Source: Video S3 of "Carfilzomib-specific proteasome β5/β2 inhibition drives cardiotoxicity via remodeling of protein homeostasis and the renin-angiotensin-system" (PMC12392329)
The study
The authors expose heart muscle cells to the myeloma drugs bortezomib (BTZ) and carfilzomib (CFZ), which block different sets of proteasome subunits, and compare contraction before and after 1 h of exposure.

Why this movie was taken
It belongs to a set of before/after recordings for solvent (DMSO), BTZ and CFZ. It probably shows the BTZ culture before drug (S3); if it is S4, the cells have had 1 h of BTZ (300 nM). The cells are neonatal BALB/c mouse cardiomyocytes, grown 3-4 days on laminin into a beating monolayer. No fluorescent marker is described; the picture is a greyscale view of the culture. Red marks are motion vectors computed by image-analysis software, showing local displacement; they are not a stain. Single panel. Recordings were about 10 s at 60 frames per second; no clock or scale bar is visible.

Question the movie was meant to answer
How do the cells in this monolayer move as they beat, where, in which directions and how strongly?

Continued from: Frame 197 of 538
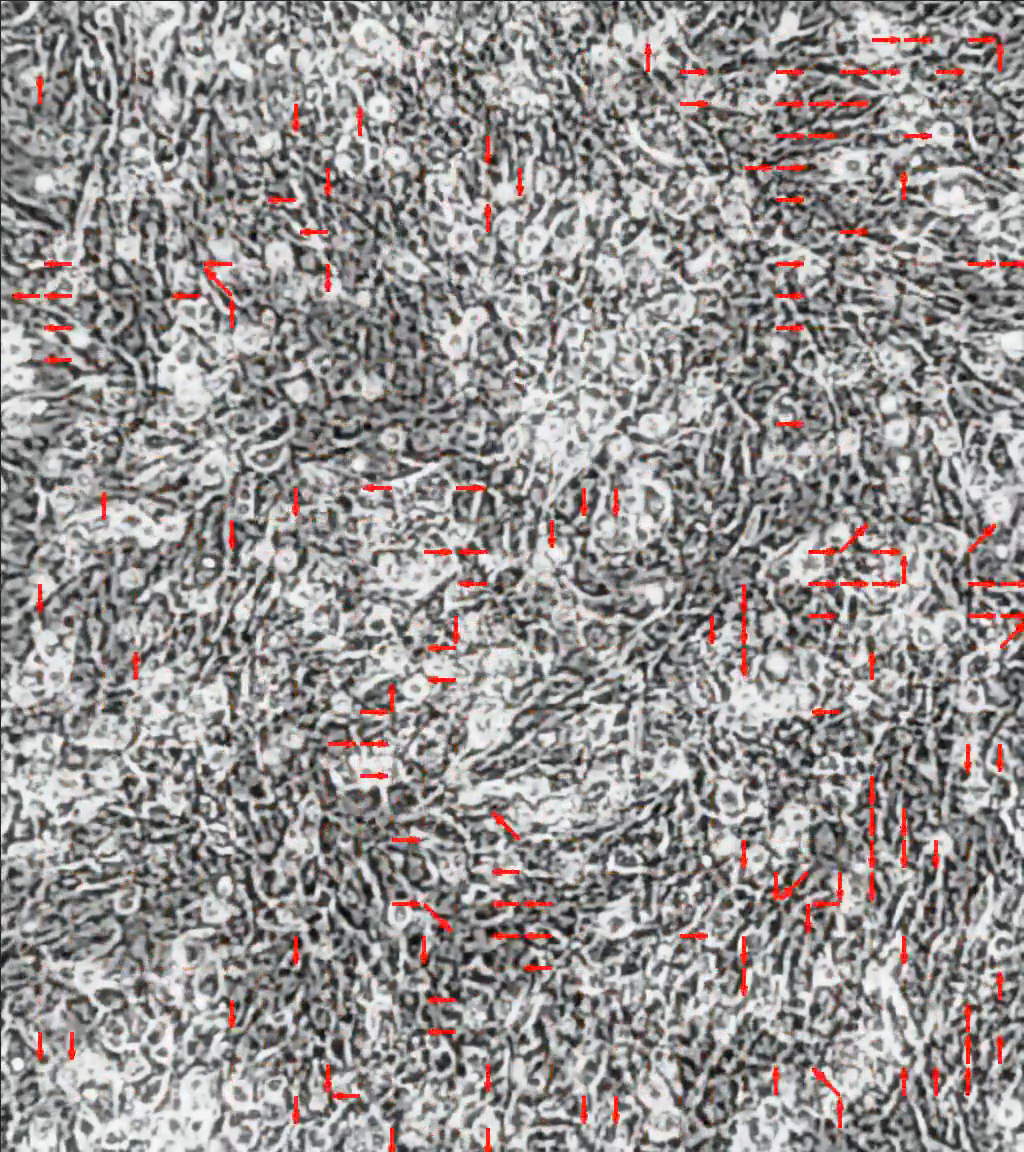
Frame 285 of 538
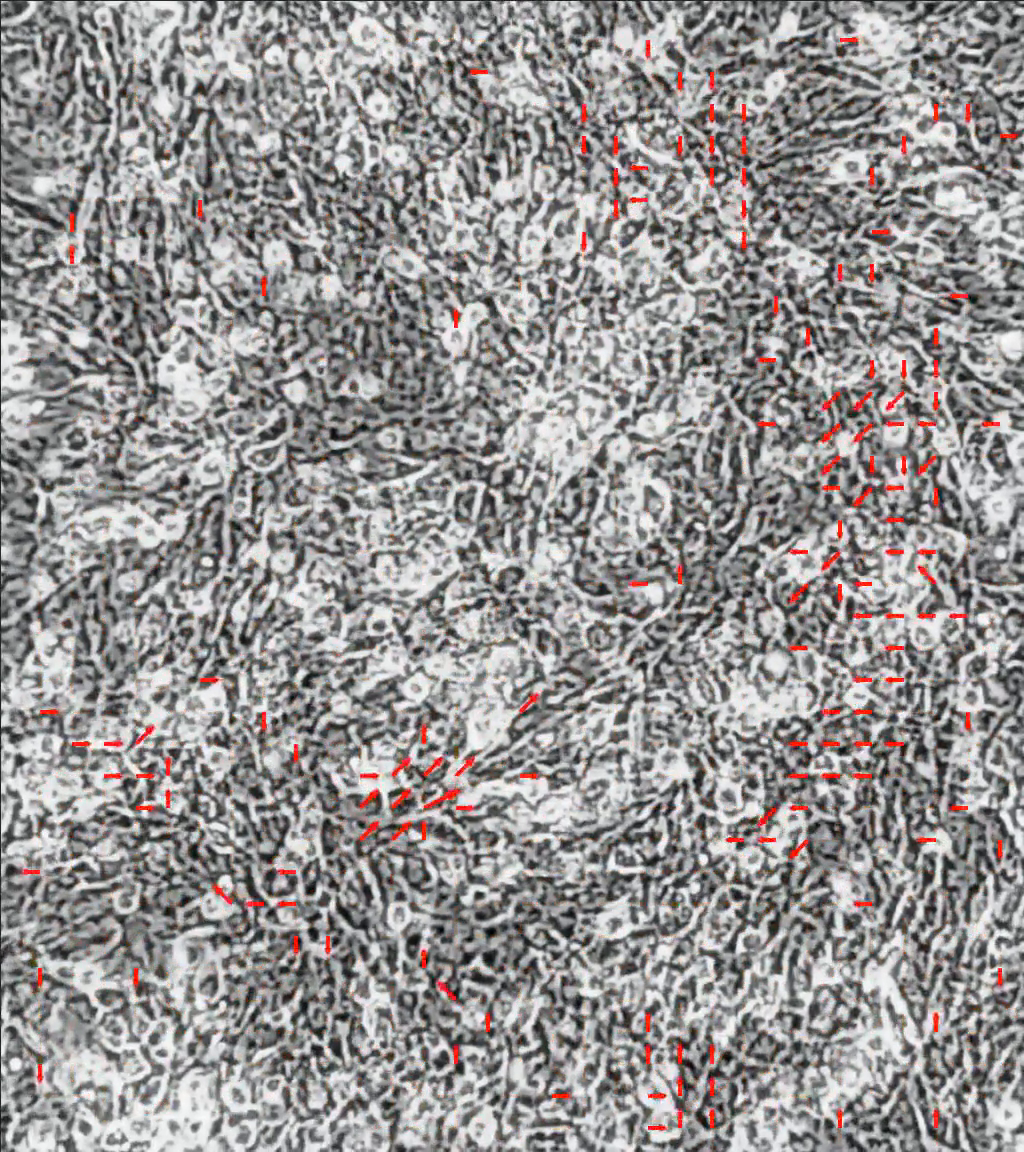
The sheet keeps the same beat and is again finishing relaxation, so nothing has changed in the tissue's state over about 1.5 s. Nearly the same cells moved the same way 20 frames earlier. Pacing and junctional coupling therefore appear stable, and the round bodies and bundles keep their places relative to each other.

This cycle sharpens the regional order. Contraction begins almost together: myocytes on the lower right flank move outward and central cells slide mainly left within about one recorded frame of each other. Relaxation is much less synchronous. Central cells return first, while the right flank recoils toward the centre roughly 35-60 ms later, with its upper part last and still moving now. Late finishing on the right flank is thus poorly explained by late activation, which weakens the idea of an inherited delay. These cells may hold tension longer, or elastic neighbours and matrix attachments may draw the sheet back at different rates.

The lower-centre bundle again ends with an oblique drift along its axis, so it repeats its loop rather than simply retracing its path.

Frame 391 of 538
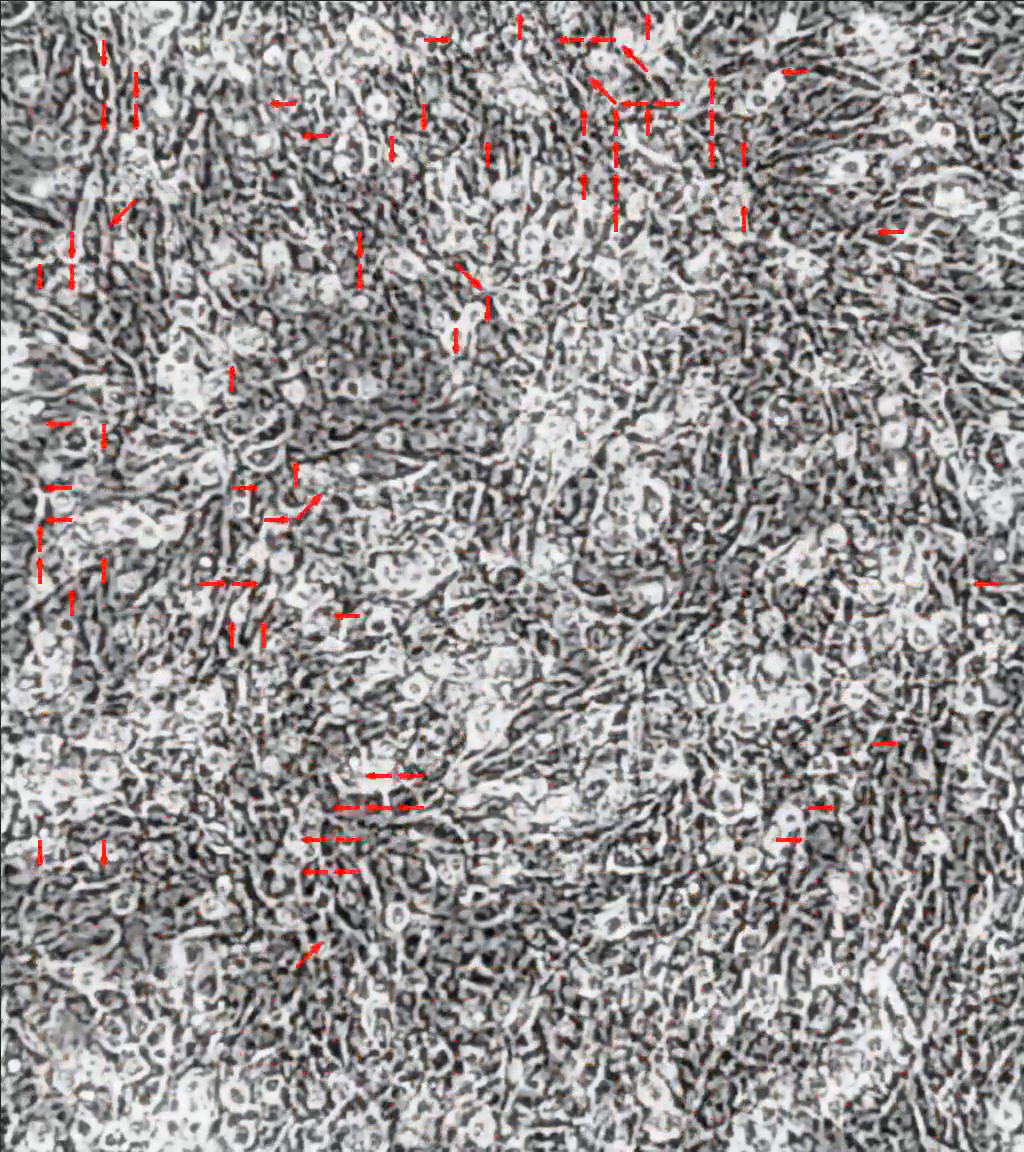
The sheet is starting a new contraction after a short rest, and its rhythm has held for about five more beats. Onsets here and near frame 15 are about 19 cycles apart, refining the period to roughly 330 ms. Bundles and round bodies keep their places relative to each other, so neither pacing nor attachment has visibly changed.

This onset repeats the one at frame 15. Myocytes in the lower-centre bundle are again among the first seen moving, sliding left; one beat earlier they were almost the only cells moving. They are thus among the first to show movement as well as the last to settle, and a late action potential alone cannot explain their late finish. They probably shorten strongly against compliant neighbours. Their lead may be only apparent, because larger motion crosses the detection limit sooner and the rest of the sheet follows within about one recorded frame.

The upper-centre group moves up now but moved down while finishing relaxation at frame 285, supporting shortening followed by elastic return. Most of the right flank and lower sheet are not yet visibly moving.

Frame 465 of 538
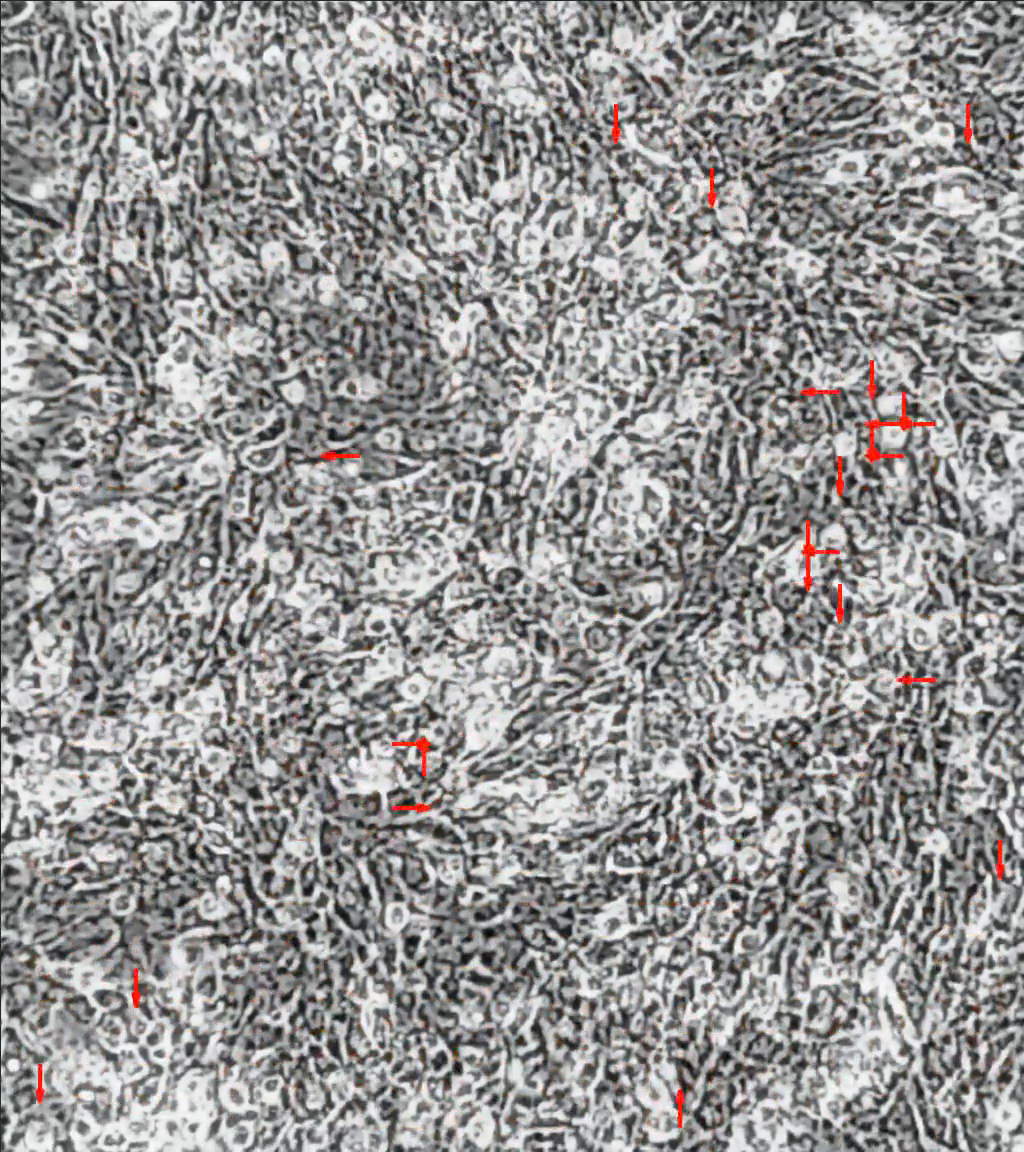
The sheet is again finishing relaxation, nine cycles after nearly the same phase at frame 285, so its period remains close to 330 ms. Bundles and round bodies keep their places relative to each other. Pacing, coupling and attachment therefore look stable over almost 8 s, which fits a baseline culture but does not exclude one already exposed to bortezomib.

This beat helps explain the lower-centre bundle's loop. Its cells slide left at onset (frame 391); here they rise, turn right near peak, return downward, then drift up and right along the bundle. That final rightward drift probably undoes the initial leftward slide, so the first displacement is the last to be recovered. The right flank also recoils late, downward and toward the centre. Both fit prolonged tension or slow elastic return better than late activation.

The few vectors left near rest are drawn longer than most mid-beat vectors although these cells move less, so vector length is rescaled between frames and does not report strength.

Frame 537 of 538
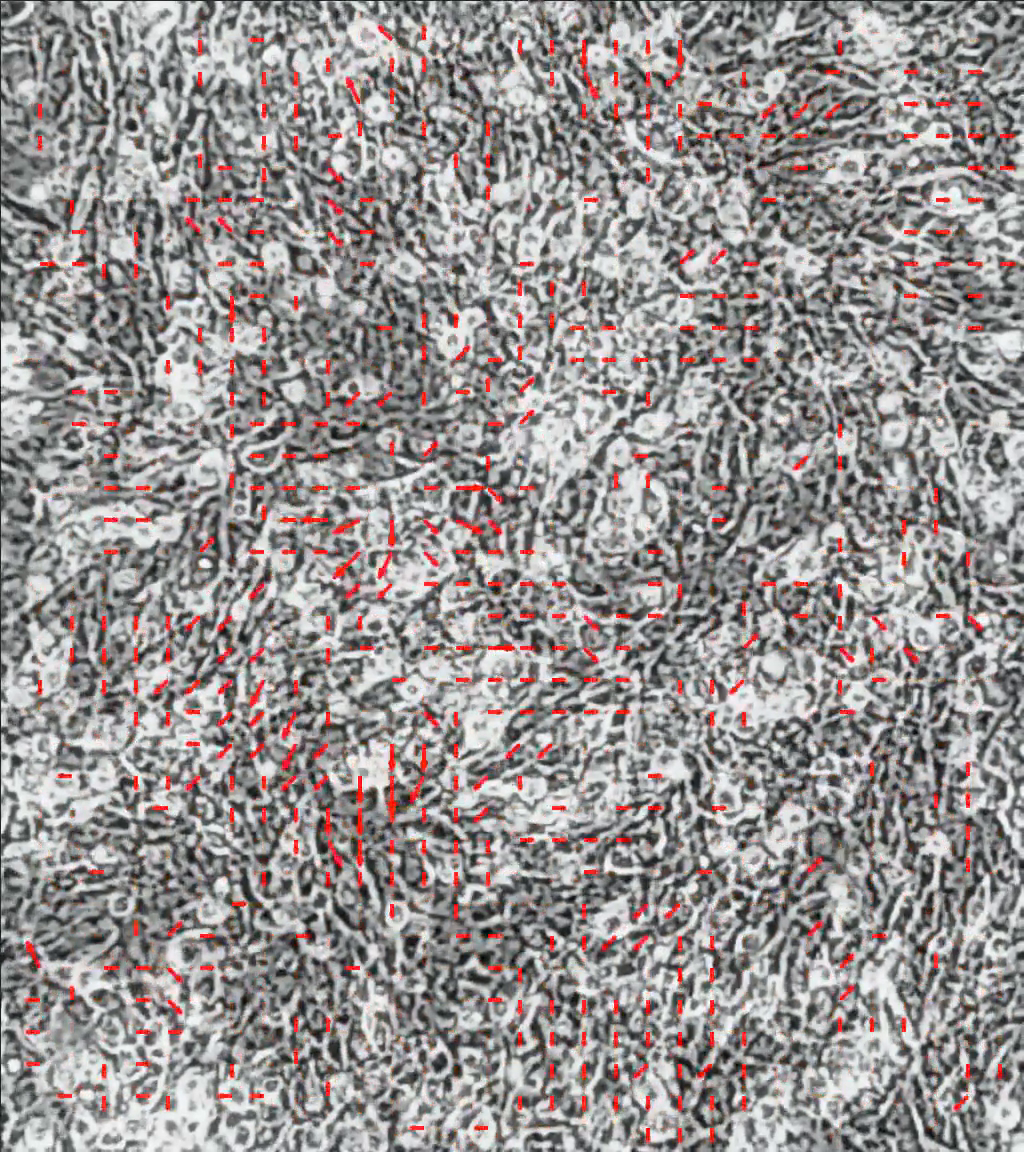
The sheet has just passed peak shortening and is entering relaxation, one more beat in an unchanged rhythm. Onsets near frames 15, 391 and 529 fit a period of about 330 ms, so pacing stays steady over roughly 27 beats. Peak displacement also stays within about 3% from beat to beat, so contractile and elastic behaviour look equally stable.

Left of centre, myocytes that slid up and right during contraction now move down and left, reversing within about 80 ms as myosin's pull gives way to elastic recoil while SERCA clears calcium. Even here the averaged return path lies to one side of the outward path, making a narrow loop. The lower-centre bundle takes a much wider one, turning right before peak and then dropping sharply, probably because neighbours on different sides pull and yield at different times.

Each neighbourhood thus follows its own repeated path under one shared rhythm. The whole field has meanwhile slid sideways together by about 0.5% of its width, probably stage or camera drift rather than cell movement; neighbours keep their arrangement. Displacement of the cells can be compared between places and beats, but force cannot. Steady beating fits either condition, so this movie alone cannot judge bortezomib's effect.

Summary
This confluent sheet of neonatal mouse cardiomyocytes beats as one mechanically linked tissue. In such sheets, gap junctions spread the action potential, calcium release lets myosin shorten sarcomeres, and calcium reuptake with elastic recoil restores length. The movie shows only the resulting movement.

Contractions begin near frames 15, 391 and 529 (about 0.2, 6.5 and 8.8 s). The beat repeats every 331 ms, about 181 per minute, for roughly 27 beats, with intervals constant to within one recorded frame. Each cycle has about 70 ms of contraction, a brief turn, about 150 ms of slower relaxation and about 110 ms of rest. Frame 1 shows the turn from peak shortening into relaxation, in nearly the same phase as frame 537.

Regions differ in timing and direction, but each repeats its own path and returns to place after every beat. A slow sideways slide, about 0.5% of the field width over 9 s, is shared by the whole field and is probably stage or camera drift. Stable beating fits either a baseline culture or one already exposed to bortezomib.

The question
The movie answers this well for timing, place and direction, and partly for strength. Almost the whole sheet moves in each beat, without one common direction. At onset (frames 15 and 391), cells above centre move up, the lower-centre bundle slides left, and cells left of centre slide up and right. Just after the peak (frame 537), many reverse: the left-of-centre cells move down and left, and the lower-centre bundle drops. Near the end of relaxation (frame 107), the right flank and that bundle finish last.

Vector lengths are rescaled between frames, so they do not report strength. The cells' own displacement does, in relative terms: the upper-centre group, lower-centre bundle, lower right flank and centre move farthest, up to nearly three times the typical cell, and peak displacement varies by only about 3% between beats. Without a scale bar or force sensor, neither micrometres nor force can be given. The likely partner recording (by file order) shows a different field beating faster, about 3.5 against 3.0 per second if both ran at 60 frames per second. The likely solvent pair also speeds up, from about 3.2 to 3.8, so a faster rate could not be credited to bortezomib.

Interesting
1. The lower-centre bundle travels a wide loop, sliding left, rising, dropping and then drifting back along its axis (frames 391, 537, 107). Narrower loops are common across the sheet. Neighbours probably pull and yield at different times. The loop is certain, its cause is not. Calcium imaging with traction-force microscopy, before and after local cutting of neighbours, would separate active pull from drag.

2. Contraction starts almost together, mostly within about one recorded frame (17 ms), but recovery is spread over about 60 ms: the centre returns first, the upper right flank and the lower-centre bundle last. Late activation therefore cannot explain the late finish; prolonged tension or slow elastic return could. In spontaneously beating sheets of human stem-cell-derived cardiomyocytes, contraction likewise began at several sites and relaxation began at the geometric centre [PMC7511828]. Voltage and calcium mapping, with myocyte and fibroblast staining, would test this.

3. The beat is almost metronomic, and its displacement pattern barely changes from beat to beat. In other murine cultures the site of origin of spontaneous activity often switched [PMC9541716]; no switch is evident in these 9 s, though motion locates origin poorly. A dominant pacemaker outside or within the field would explain this. The rhythm is certain, its source is open. Longer voltage mapping over a wider field, and blocking If with ivabradine, would help.

